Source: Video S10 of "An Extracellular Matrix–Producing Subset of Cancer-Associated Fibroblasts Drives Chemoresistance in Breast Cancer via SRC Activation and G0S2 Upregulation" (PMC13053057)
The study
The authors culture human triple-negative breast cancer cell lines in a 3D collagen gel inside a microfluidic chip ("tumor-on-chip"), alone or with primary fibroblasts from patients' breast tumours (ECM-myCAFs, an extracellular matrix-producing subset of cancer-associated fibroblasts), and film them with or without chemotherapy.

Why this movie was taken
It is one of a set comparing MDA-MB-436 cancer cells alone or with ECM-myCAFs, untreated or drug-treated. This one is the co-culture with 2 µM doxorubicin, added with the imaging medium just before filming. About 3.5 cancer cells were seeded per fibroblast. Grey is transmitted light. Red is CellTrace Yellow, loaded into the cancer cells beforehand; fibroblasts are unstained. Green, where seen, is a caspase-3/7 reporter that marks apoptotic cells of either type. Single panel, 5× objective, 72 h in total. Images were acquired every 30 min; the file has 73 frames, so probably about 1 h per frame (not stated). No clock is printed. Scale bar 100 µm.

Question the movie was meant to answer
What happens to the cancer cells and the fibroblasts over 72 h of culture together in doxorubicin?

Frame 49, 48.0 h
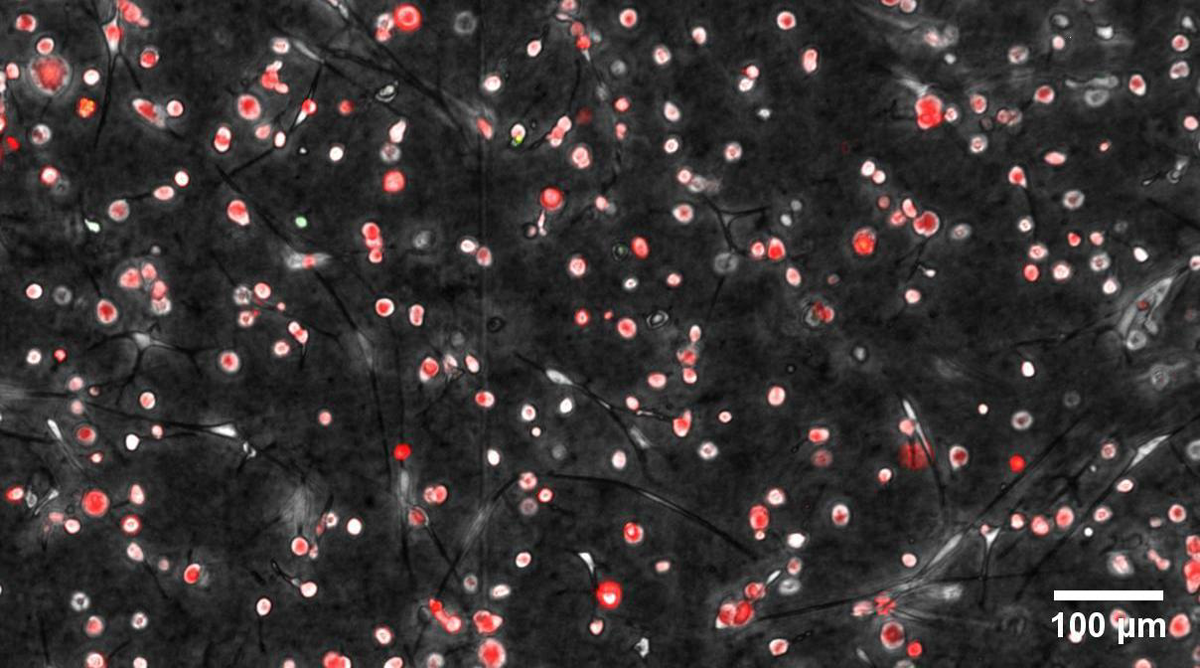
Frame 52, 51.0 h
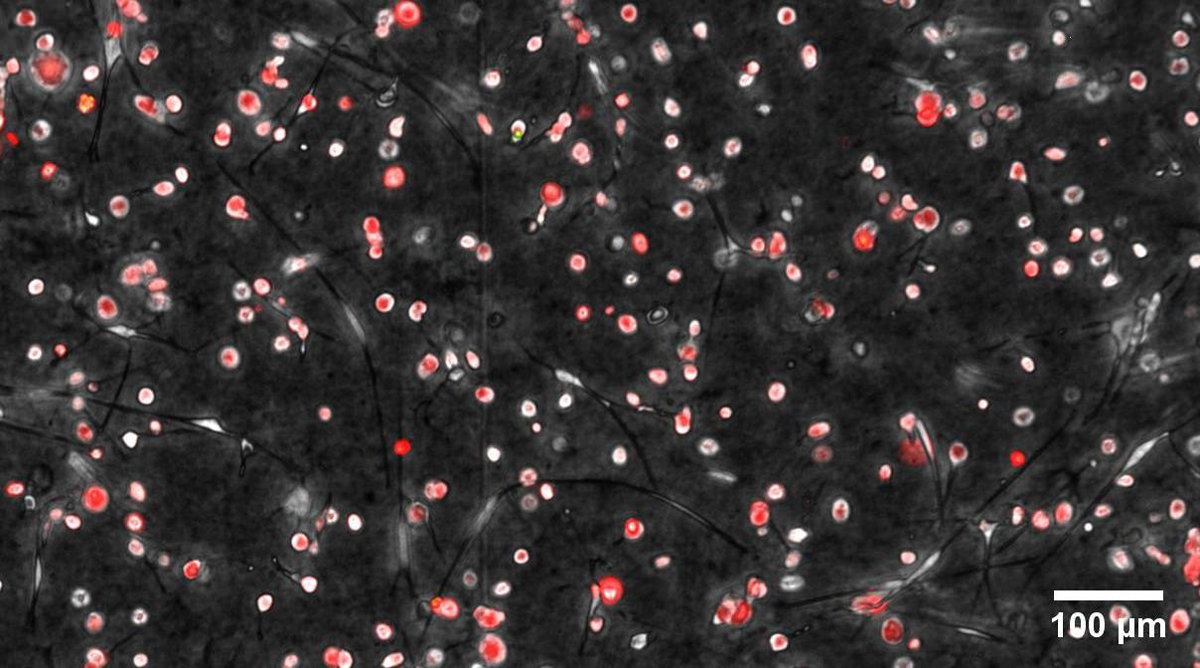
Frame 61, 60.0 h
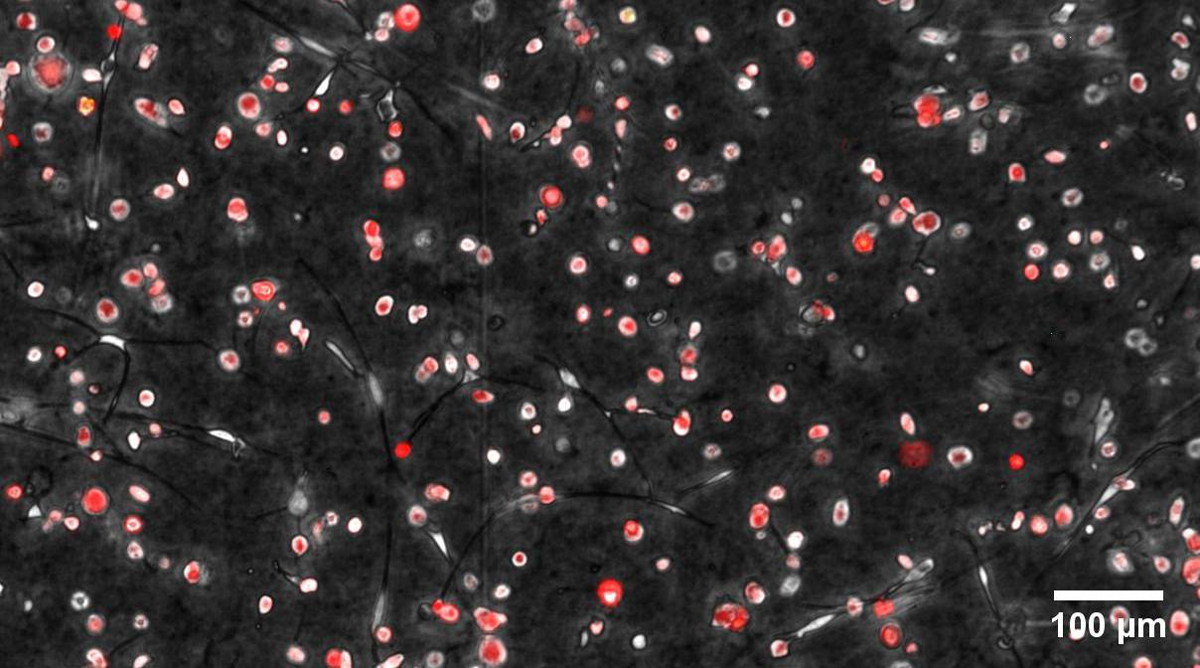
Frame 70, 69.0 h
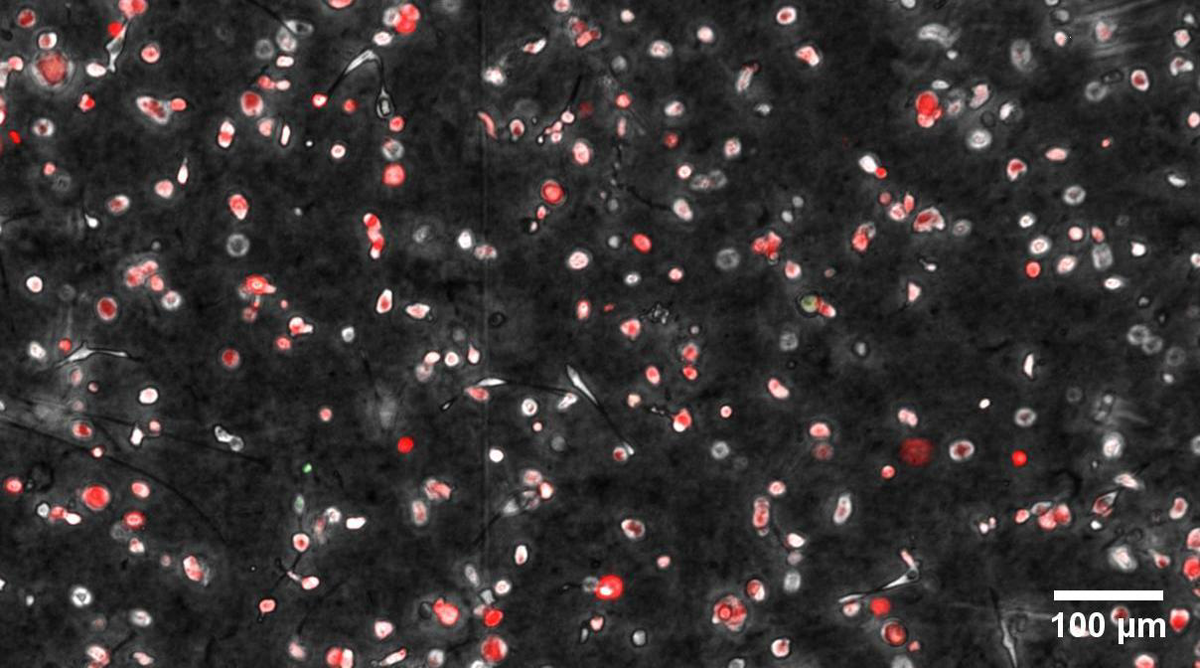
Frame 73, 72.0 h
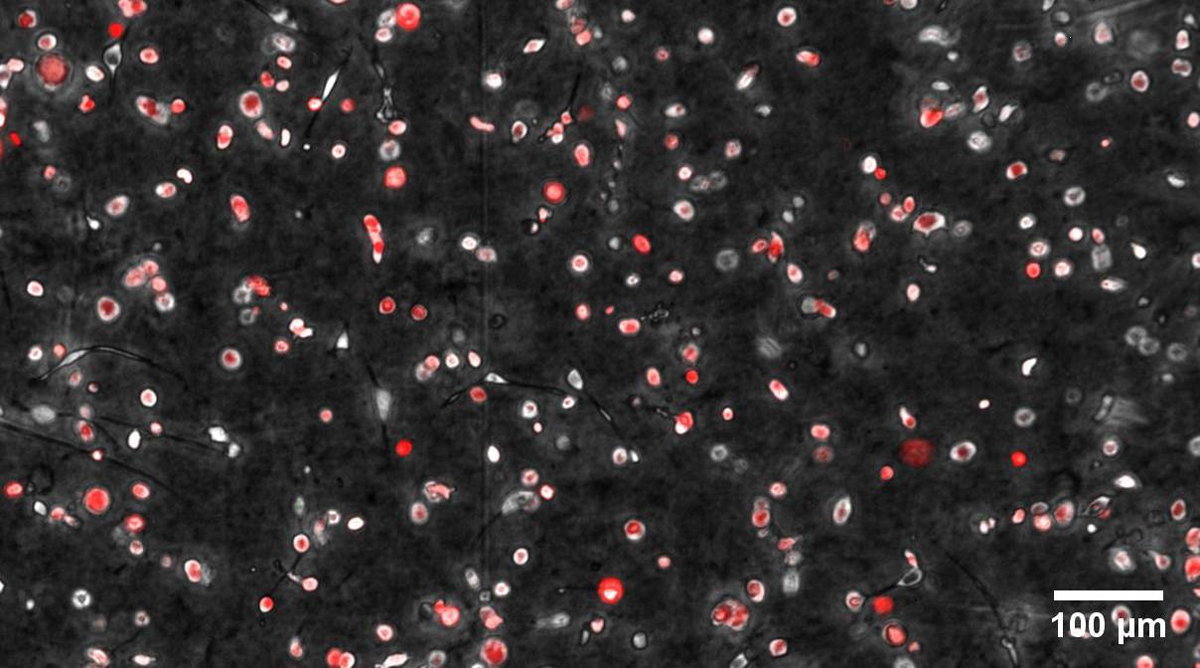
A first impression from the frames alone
A fibroblast delivers a dead cancer cell to another cancer cell, and the combined mass then swells and breaks up. Seen: the carried labelled body travels inside the fibroblast's outline at 47-57 h and reaches a round cancer cell at about 59 h. At 60-61 h the two labelled bodies are no longer separable and form one larger, brighter, ring-like body; the carrying spindle is no longer distinct. From 63 h the mass is irregular, and by 69-72 h it is ragged, with hollow unlabelled bodies beside it and no clear caspase signal. The notes record the carriage and the late raggedness but do not connect them. Inference: the cargo may have been pressed on, taken up by or fused with the recipient, or the fibroblast may have collapsed around both. Overlap in depth could mimic merging.

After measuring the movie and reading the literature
Corpse-carrying fibroblast runs into another cancer cell
In one case, a fibroblast carried a dying cancer cell for about a day and a half and passed over one cancer cell without lasting change. It then pressed onto a second, which dimmed, became inseparable from the fibroblast and its cargo and ended ragged; whether anything was handed over, or caused the change, is untested.

The tests that would settle this claim, depth and separate labels for cargo and recipient, cannot be run on this wide-field movie. The one internal test went against it: of two cancer cells that the laden fibroblast overlapped, one separated intact.

The story starts before the first reader's window. A large labelled cancer cell touches a fibroblast process at f12-13, dims, flashes caspase at f15-16, shrinks and is enclosed in the fibroblast's outline by f23-26. The fibroblast carries it leftward; its displacement is the largest of 295 tracks. This looks like clearance of a dying cancer cell by a fibroblast; internalisation is inferred.

At f43-46 the fibroblast and its cargo crossed a cancer cell in a column. For two frames the red bodies were inseparable and redder; then they parted, and the crossed cell stayed intact (by eye). At f57-58 the same fibroblast reached another cancer cell. That cell's grey level fell from 218 to 124 over f56-60, while two neighbours changed far less. Only at f61 did all three become one ringed body. It was irregular by f66 and ragged by f72-73.

So the sequence is real, once, but the recipient changes before the merge. The brightening is confounded, because red is added to grey and clips at 255. The swelling is one frame of 741 px against about 510 px summed, then about 585-630 px. The hollow bodies were there at f40. Grey at the site recovered to 170-200 at f67-69, against outright lysis at f61. Caspase stayed low. A focus step at f69-70 may add to the ragged look.

Comparable reddening occurs in an isolated cell with no visible carrier, and the target ranks third of 195. I favour wrapping or overlay of a deteriorating second cell (about 55%), over coincident death (25%), transfer or fusion (10%) and fibroblast collapse (10%).

None of four other movies gave carriage followed by a lasting merge among the tracks examined; the tracker breaks on contact, so this is weak.

In the passages and figures seen (Figs 2, 4, S2), the paper scores death and proximity, not carriage or engulfment. Fibroblasts engulf dead cells, and astrocytes gather corpses on film. What is left is a single onward encounter, worth a two-label confocal follow-up; cause and transfer are untested.

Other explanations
1. Recipient independently sick while the fibroblast is nearby (25%). For: doxorubicin; isolated cell (670,144) reddens about 4-fold at f59 with no visible carrier; target only third of 195. Against: timing at contact; parallel with the first victim.
2. True handover, uptake or fusion (10%). For: ring with bright centre at f61-63, lasting inseparability. Against: no depth or second label; the column pass looked similar for two frames and separated; dimming precedes the merge.
3. Fibroblast dies or rounds around both (10%). For: spindle lost at f61; bright elongated body at f66-71. Against: process and crescent persist; no green signal.
4. Pure focus or display artefact. Clipping can explain much of the brightening, but local neighbours change far less at f56-60. Rejected as the whole explanation; focus may add to the look after f69.
5. Doxorubicin's own red fluorescence in the TXRed channel (cube; fluorescence is established knowledge) may brighten permeabilised cells. Untested.

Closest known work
Nearest opened: PMC3312890 (passages). Time-lapse of astrocytes gathering and engulfing whole corpses; 21 of 26 neurons touching free corpses died, while neurons near corpses inside astrocytes were unaffected. Same: a non-professional phagocyte collects corpses, and corpse contact matters. Differs: cell types, brain-injury culture, and there the engulfed corpses were harmless.
PMC6695441 (opened, passages): 21 normal cell lines, including primary fibroblasts, engulf necrotic cells of the same line, one fibroblast shown by z-stack. Differs: no carriage or second encounter in the passages read.
PMC9818278 (opened, passages): MCF-7, MDA-MB-231 and primary fibroblasts engulf dead cells of their own type. Differs likewise.
PMC3344932 (abstract only): primary human fibroblasts engulf apoptotic cervical cancer bodies within 30 min.
PMC9632905 (abstract only): senescent tumour cells engulf neighbours after chemotherapy.
Left as new: one filmed case of a breast-tumour fibroblast carrying a dying cancer cell onto another cancer cell in a collagen gel. Seven searches found no match; abstracts only, so not exhaustive.

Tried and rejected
Red gain as a test of fusion: rejected because red clips. Hollow bodies as break-up products: rejected, they pre-exist. Whole-field focus loss as cause of the merge: rejected from local neighbours. A first ranking script returned no output and was redone. The numerical trace of the column-bottom cell fell on background, so that control rests on images only; it could not be redone because all 40 calls were used. The displacement tracker detects the known case in S10 but breaks on contact. Identity of the fibroblast over f17-57 was followed by eye, with skipped frames.

